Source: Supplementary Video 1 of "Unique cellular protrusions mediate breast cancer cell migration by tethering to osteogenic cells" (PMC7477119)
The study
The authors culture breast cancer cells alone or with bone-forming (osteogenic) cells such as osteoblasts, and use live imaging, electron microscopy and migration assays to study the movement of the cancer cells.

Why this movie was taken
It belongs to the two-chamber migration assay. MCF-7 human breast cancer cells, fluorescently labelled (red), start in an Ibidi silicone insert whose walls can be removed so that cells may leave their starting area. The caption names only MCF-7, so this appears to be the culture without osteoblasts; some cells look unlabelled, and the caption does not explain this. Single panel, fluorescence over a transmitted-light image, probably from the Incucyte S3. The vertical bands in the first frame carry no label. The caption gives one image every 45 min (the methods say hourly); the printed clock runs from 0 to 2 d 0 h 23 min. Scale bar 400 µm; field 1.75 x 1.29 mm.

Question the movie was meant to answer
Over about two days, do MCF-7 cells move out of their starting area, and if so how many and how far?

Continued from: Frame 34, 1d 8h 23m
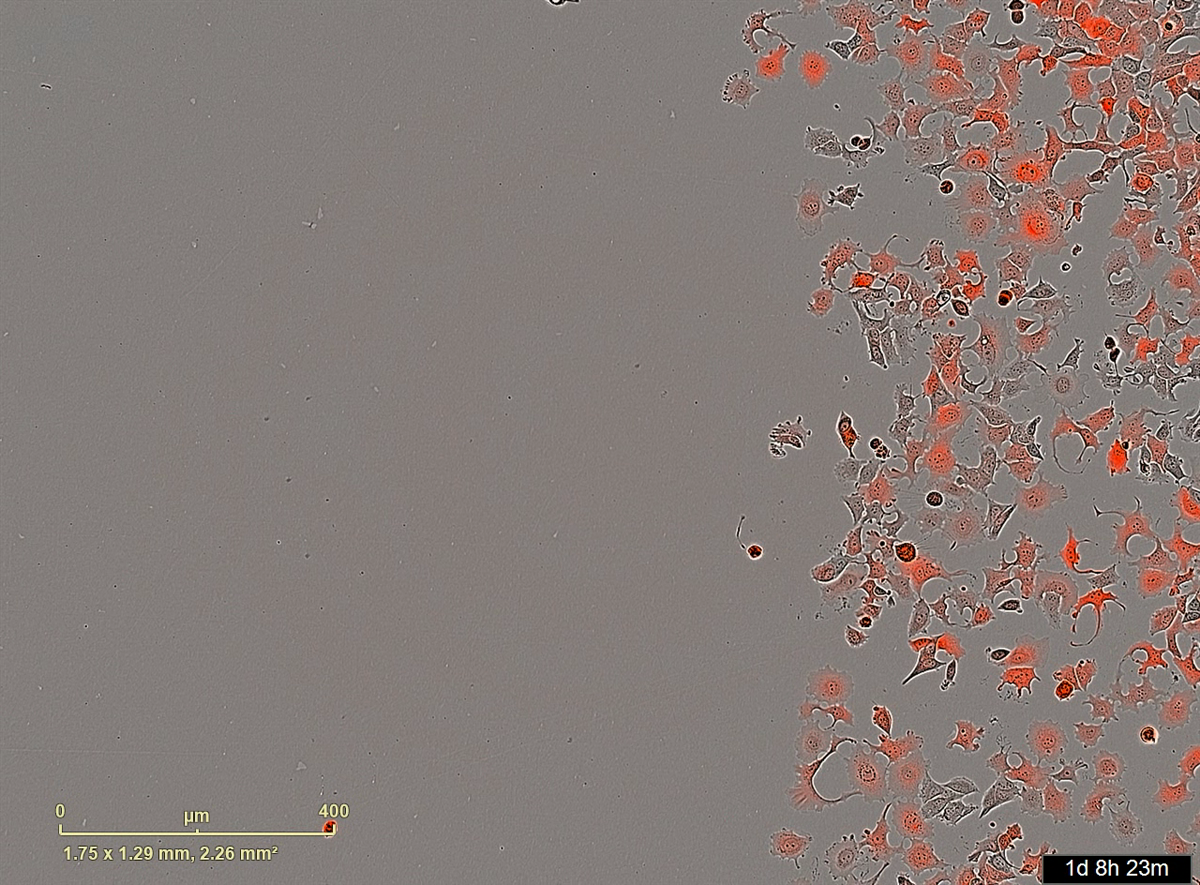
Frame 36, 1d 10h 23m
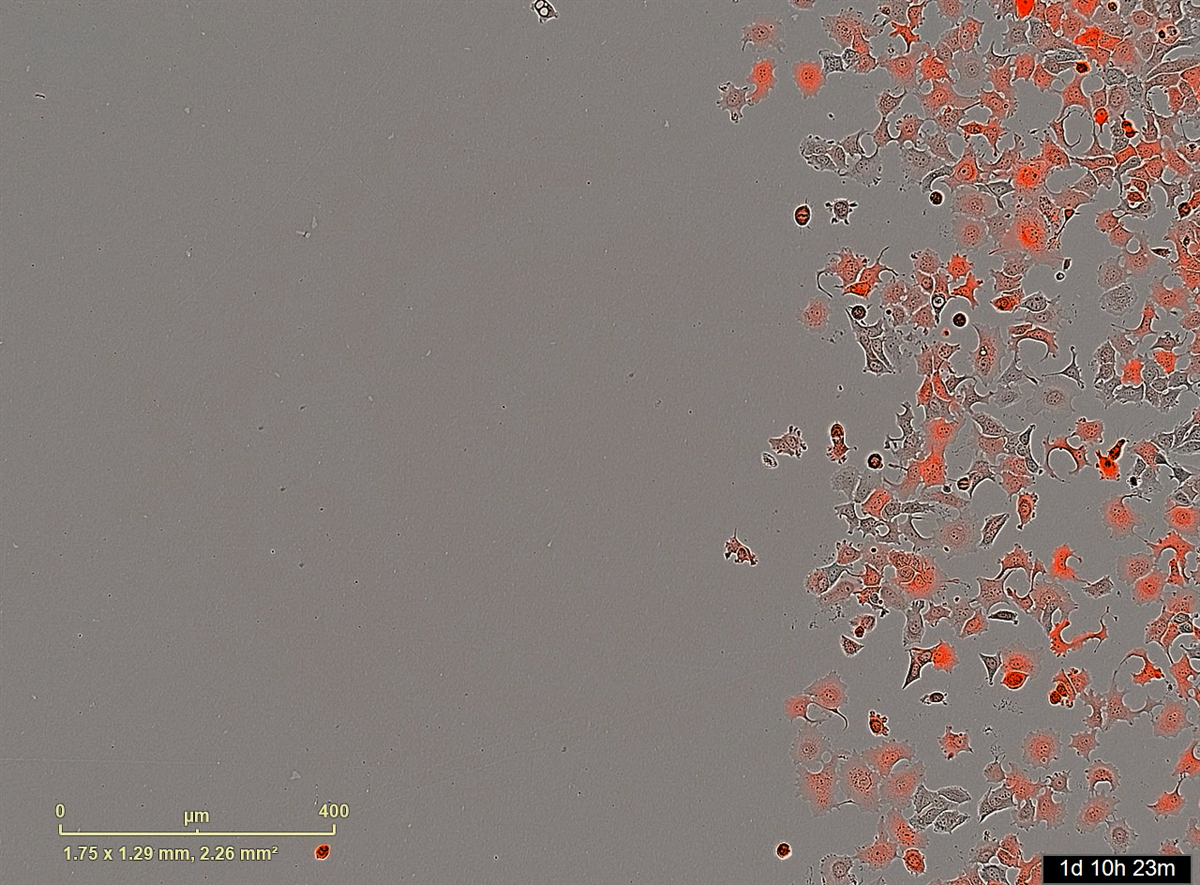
The MCF-7 population is still dividing fast enough to refill its edge, and the tethered cell ahead of it has regained its grip and probably divided. It flattens by 1d 9h 23min beside a darker rounded half, and an hour later two bodies with short spiky protrusions meet at a visible border, the long process mostly drawn in. Its two or more hours of rounding were therefore probably mitosis. The pair stays about 100 µm beyond the main front without crawling on.

Two round cells behind the front each split within an hour, and the daughters re-spread by 10h 23min; the close pair near the front also flattens into separate daughters. A leading labelled cell, faint on the first day, retracts into a ball crossed by a dark bar, probably a metaphase plate. The banded labelled cell behaves differently: it flattens as one body containing a round inclusion instead of giving two separate daughters. The long-rounded, formerly two-lobed cell is a single ball again, so it did not divide.

One outpost cell separates only slightly. An unlabelled cluster at the upper margin, already partly visible, is farther ahead, but its origin is unseen. The isolated labelled body slips about 20 µm, suggesting loose attachment. The front itself holds.

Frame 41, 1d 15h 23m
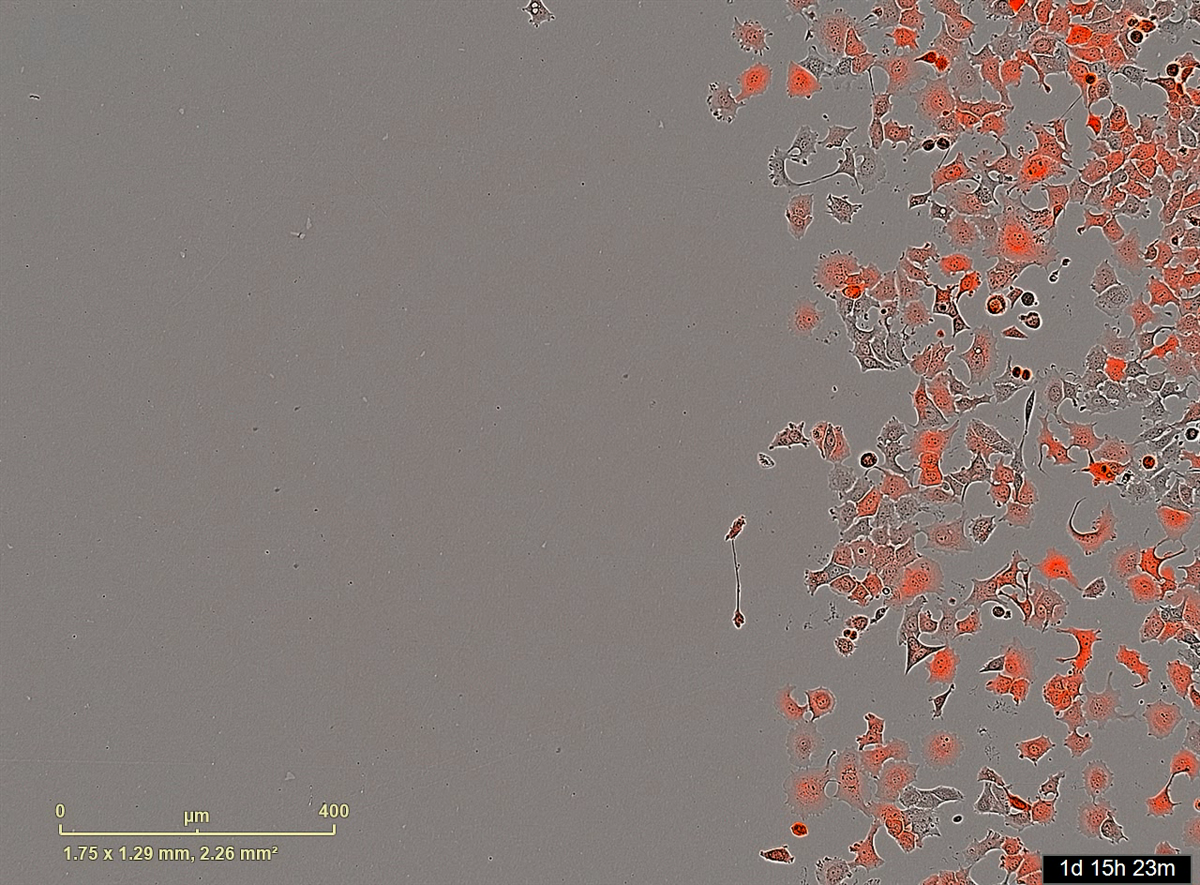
The MCF-7 population keeps dividing along its edge, and the two probable daughters beyond the front crawl apart. They pull about 135 µm apart along the front by 1d 15h 23min, joined by a thinning thread, but neither gains ground outward. The thread could be an unsevered midbody bridge; without nuclear labelling, one cell stretched between two adhesions also remains possible.

Near the front, several cells round up, two showing a probable metaphase plate, then become pairs within an hour and re-spread within the next hour or so. The labelled cell that flattened around an inclusion rounds again, and by 13h 23min a pale crescent separates an inner body from its rim. This looks like one cell inside another. In other work adherent MCF-7 cells do internalise dividing neighbours (mitotic entosis, PMC5505699), but a vacuolated cell is not excluded. A different rounded cell stays undivided for all five hours, after some 11 hours round already, suggesting arrest or failing health.

The isolated labelled body travels roughly 700 µm back to the front within two hours, so it was carried passively. A faint upper-edge group extends roughly 40 µm outward, but most of the front holds, so proliferation still outpaces migration.

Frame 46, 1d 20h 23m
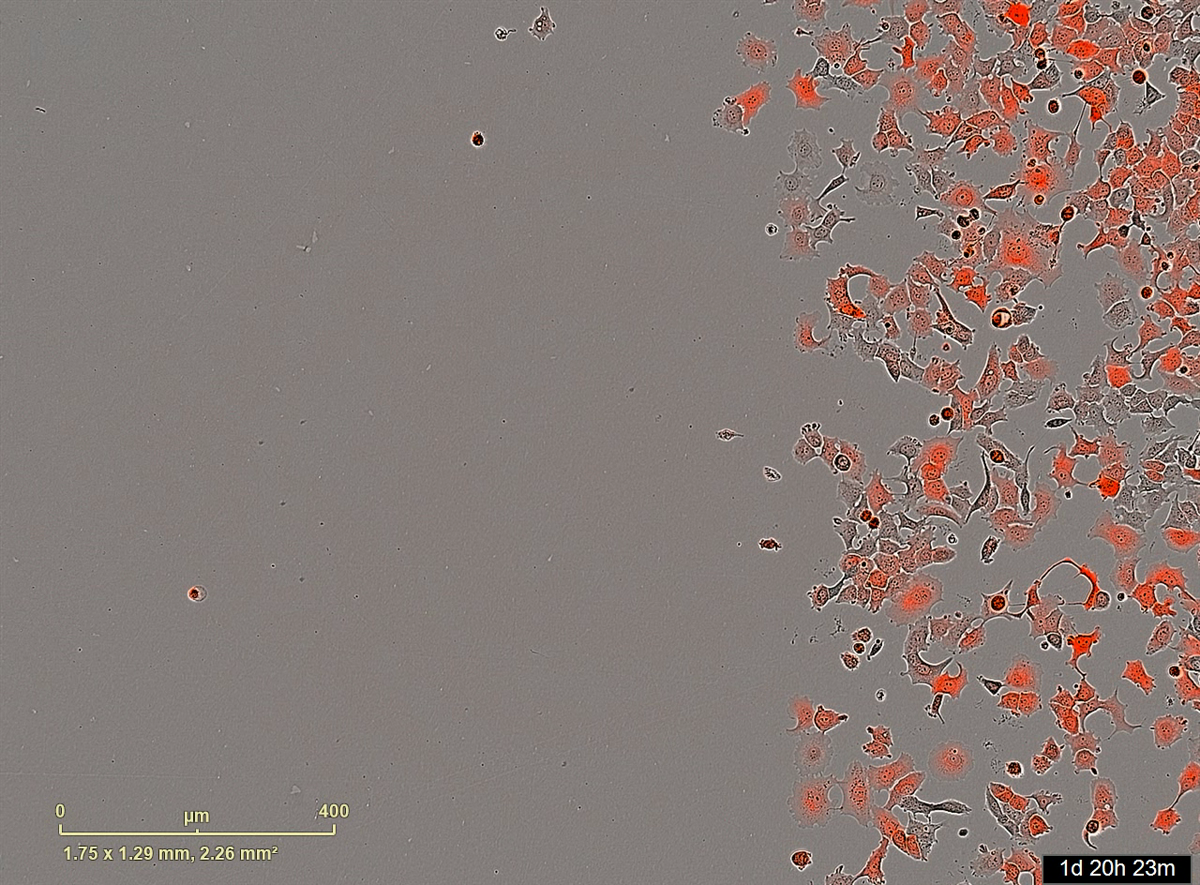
The MCF-7 population keeps dividing at its edge, while the pair beyond the front separates and loses its grip. The thread stretches to about 170 µm, then is gone by 1d 17h 23min. Both bodies spring inward from its ends and stay compact. This favours two daughters leaving a late midbody bridge over one stretched cell, although a torn cell remains possible. One body draws back toward the front. The other vanishes from its site by 20h 23min as a similar labelled body appears about 750 µm farther out. If they are the same cell, it was carried in the medium, as was probably another body appearing at distance; neither should count as migration.

Within the front, labelled round cells become pairs within an hour and re-spread. The pale space around the inner body of the cell-in-cell-like structure widens by 17h 23min and then persists, as an entotic vacuole would, though plain vacuolation could look similar. The long-undivided round cell, a separate cell, drifts toward its neighbours and is gone by 20h 23min after about 20 hours round, so it probably detached. The outpost moves about 20 µm back and joins its neighbours along shared borders, so even the early emigrants rejoin the population. Allowing for field shift, the main front still holds.

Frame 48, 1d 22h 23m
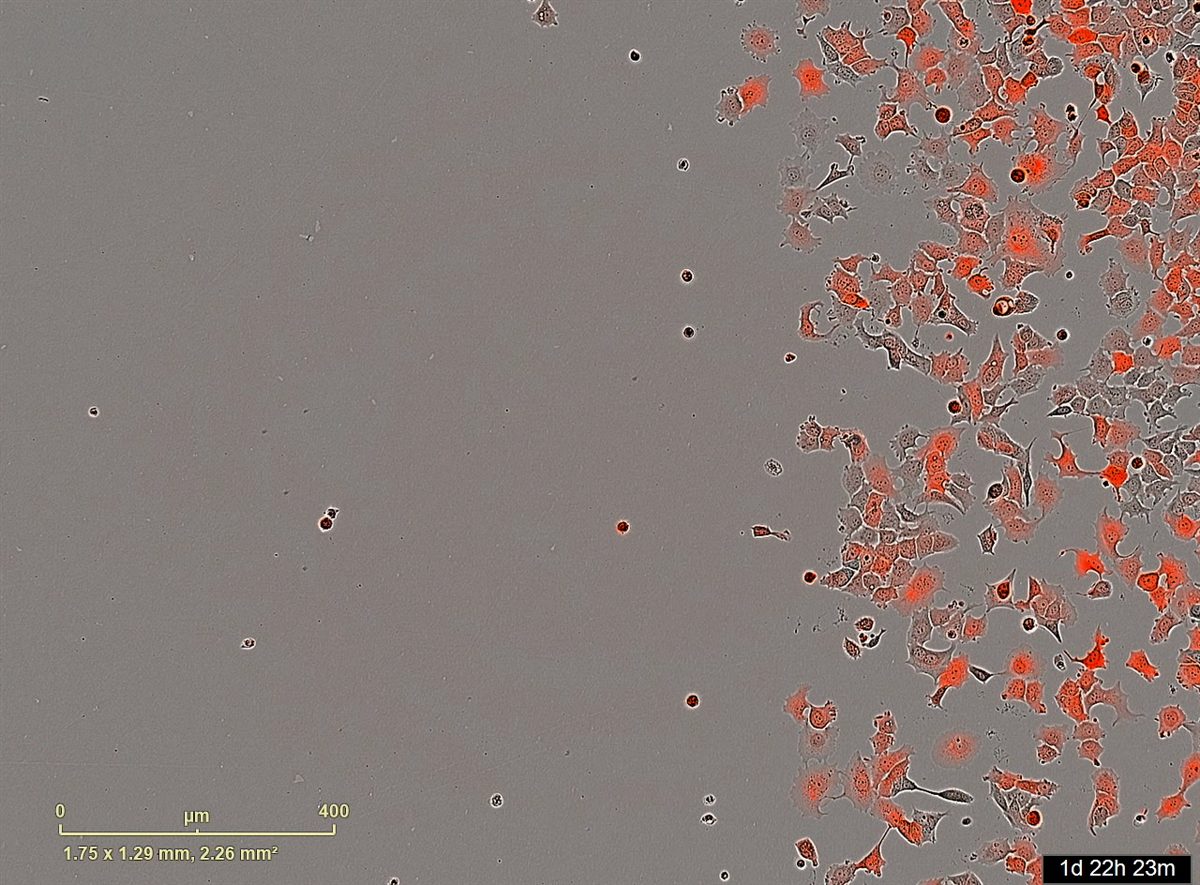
The MCF-7 population sheds or redistributes loosely attached cells, but its adherent front does not advance. Between 1d 21h 23min and 1d 22h 23min, about 15 compact bodies, some labelled, appear across the open surface, the farthest about 1 mm out. Such distances in an hour, without intermediate positions or spreading, mean transport in the medium, probably after a disturbance or fluid exchange. They may be dying, mitotic or merely weakly attached cells. Counting them would greatly overstate migration. The earlier isolated labelled body and a small unlabelled body ahead of the front also leave their sites.

The remaining labelled cell beyond the front stretches into a rod, then becomes tadpole-shaped with its tail toward the population, so it has regained grip without travelling outward. Deeper in, a strongly labelled cell draws in most of its long arched process within an hour, probably by actomyosin contraction after release. A round labelled cell divides, and an earlier pair re-spreads. The hollow cell persists.

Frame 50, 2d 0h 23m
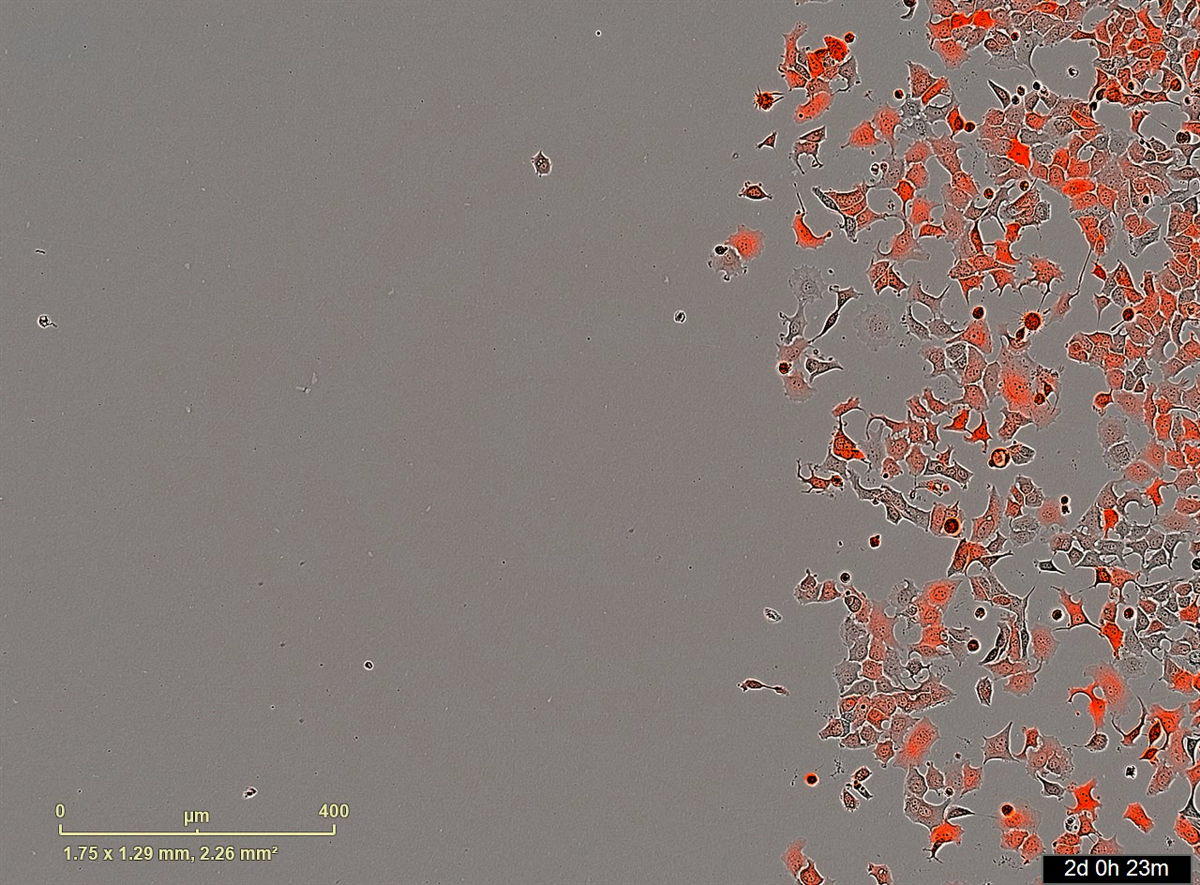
The MCF-7 population ends two days still cohesive and dividing, with its edge almost where it was. The field slid about 225 µm along the front in the last hour, so the cells newly seen at the upper edge are not arrivals. Against fixed neighbours, the front, the paired leaders and the tadpole-shaped cell hold position.

Most of the scattered compact bodies are gone within an hour, and a few appear elsewhere, as expected of weakly attached cells carried in the medium. One spread, unlabelled cell roughly 280 µm beyond the nearest leaders stays put, as it has since it came into view at the upper margin more than 12 hours ago, so it is attached, but whether it crawled or settled there is unknown.

Within the population, a strongly labelled cell draws into a ball with radiating fibres, probably entering mitosis, while a rounded labelled cell gives way to spread ones, probably after division. Others reshape in place; the hollow, cell-in-cell-like structure persists.

So these cells have working protrusion, contraction and division machinery, but a few travel only tens of micrometres to about 100 µm, leaving about 1.05 mm largely uncolonised. Weak persistence and cell-cell adhesion probably contribute; neither was tested here.

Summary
MCF-7 cells move by actin protrusion, adhesion and rear retraction, but cell-cell contacts and weak directional persistence probably limit their net travel. At 0 h they are sparse singles and small islands beside the silicone wall, which is gone by 23 min. By 7 h most compact cells have spread, covering over half as much ground again, and many become arched with thin processes. By 14 h the edge has gained about 40 µm and a few leaders roughly 50-80 µm, then most stall, retract or round up. From about 9 h onward, and more often on the second day, cells round, become pairs and re-spread, so division, with some contribution from spreading and arrivals, fills gaps while the front holds. The label per unit of cell area roughly triples from 7 h to the end, while a fluorescent fragment stays constant, so the reporter probably accumulates and some cells that first looked unlabelled are MCF-7. Ahead of the front, one tethered cell rounds, probably divides, and its two bodies part on a thread, lost by 1d 17h; the early outpost rejoins its neighbours. At 1d 22h, compact bodies scatter across the open surface and most soon vanish, as expected of cells carried in the medium. By 2d the population is denser and more closely packed, but its edge has barely advanced.

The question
Only a few MCF-7 cells crawl out: the front stays near the former wall, while a handful of leaders and their probable daughters occupy ground up to roughly 100 µm beyond it. About 1.05 mm remains largely empty. The frames at 0 h, 14h 23m, 1d 6h, 1d 15h and 2d 0h show this. The movie answers it fairly clearly for this field, but only partly for numbers. Division adds cells outside the front, some bodies drift in the medium, and one attached cell about 280 µm beyond the nearest leaders has an unseen origin. One field cannot give a population rate. In the companion movie with osteoblasts (Supplementary Video 2), elongated unlabelled cells lead several hundred micrometres into the gap by two days, which no group of cells does here; this fits an osteoblast-free culture, but this movie alone cannot say whether osteoblasts change MCF-7 behaviour.

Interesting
1. Two bodies ahead of the front, first seen with a border between them after a rounded phase, separate on a thread reaching about 170 µm, then spring back when it is lost. This could be late abscission, with daughters pulling apart a midbody bridge; in HeLa cells tension on the bridge delays abscission (PMC9730121). I am moderately sure; one torn cell is the alternative. Nuclear and tubulin labels, with imaging every few minutes, would distinguish them.

2. Arched cells with long curled processes are common in the sparse culture at 14 h, whereas polygonal packed cells predominate in the denser regions by 2 d. Contacts may suppress uneven retraction. The shape change is clear, the cause is a guess. Vary seeding density, block E-cadherin or inhibit ROCK, and measure shape and persistence.

3. One labelled cell behind the front rounds at 1d 7h, shows a band across it an hour later, flattens around a round inclusion instead of giving two separate daughters, and from about 1d 13h holds an inner body in a pale hollow to the end. Mitotic entosis, reported in adherent MCF-7 (PMC5505699), would fit; a failed division with vacuolation is the alternative. My confidence is moderate for cell-in-cell and low for the route. Membrane, nuclear and lysosomal labels in confocal stacks, with ROCK inhibition, could separate them.

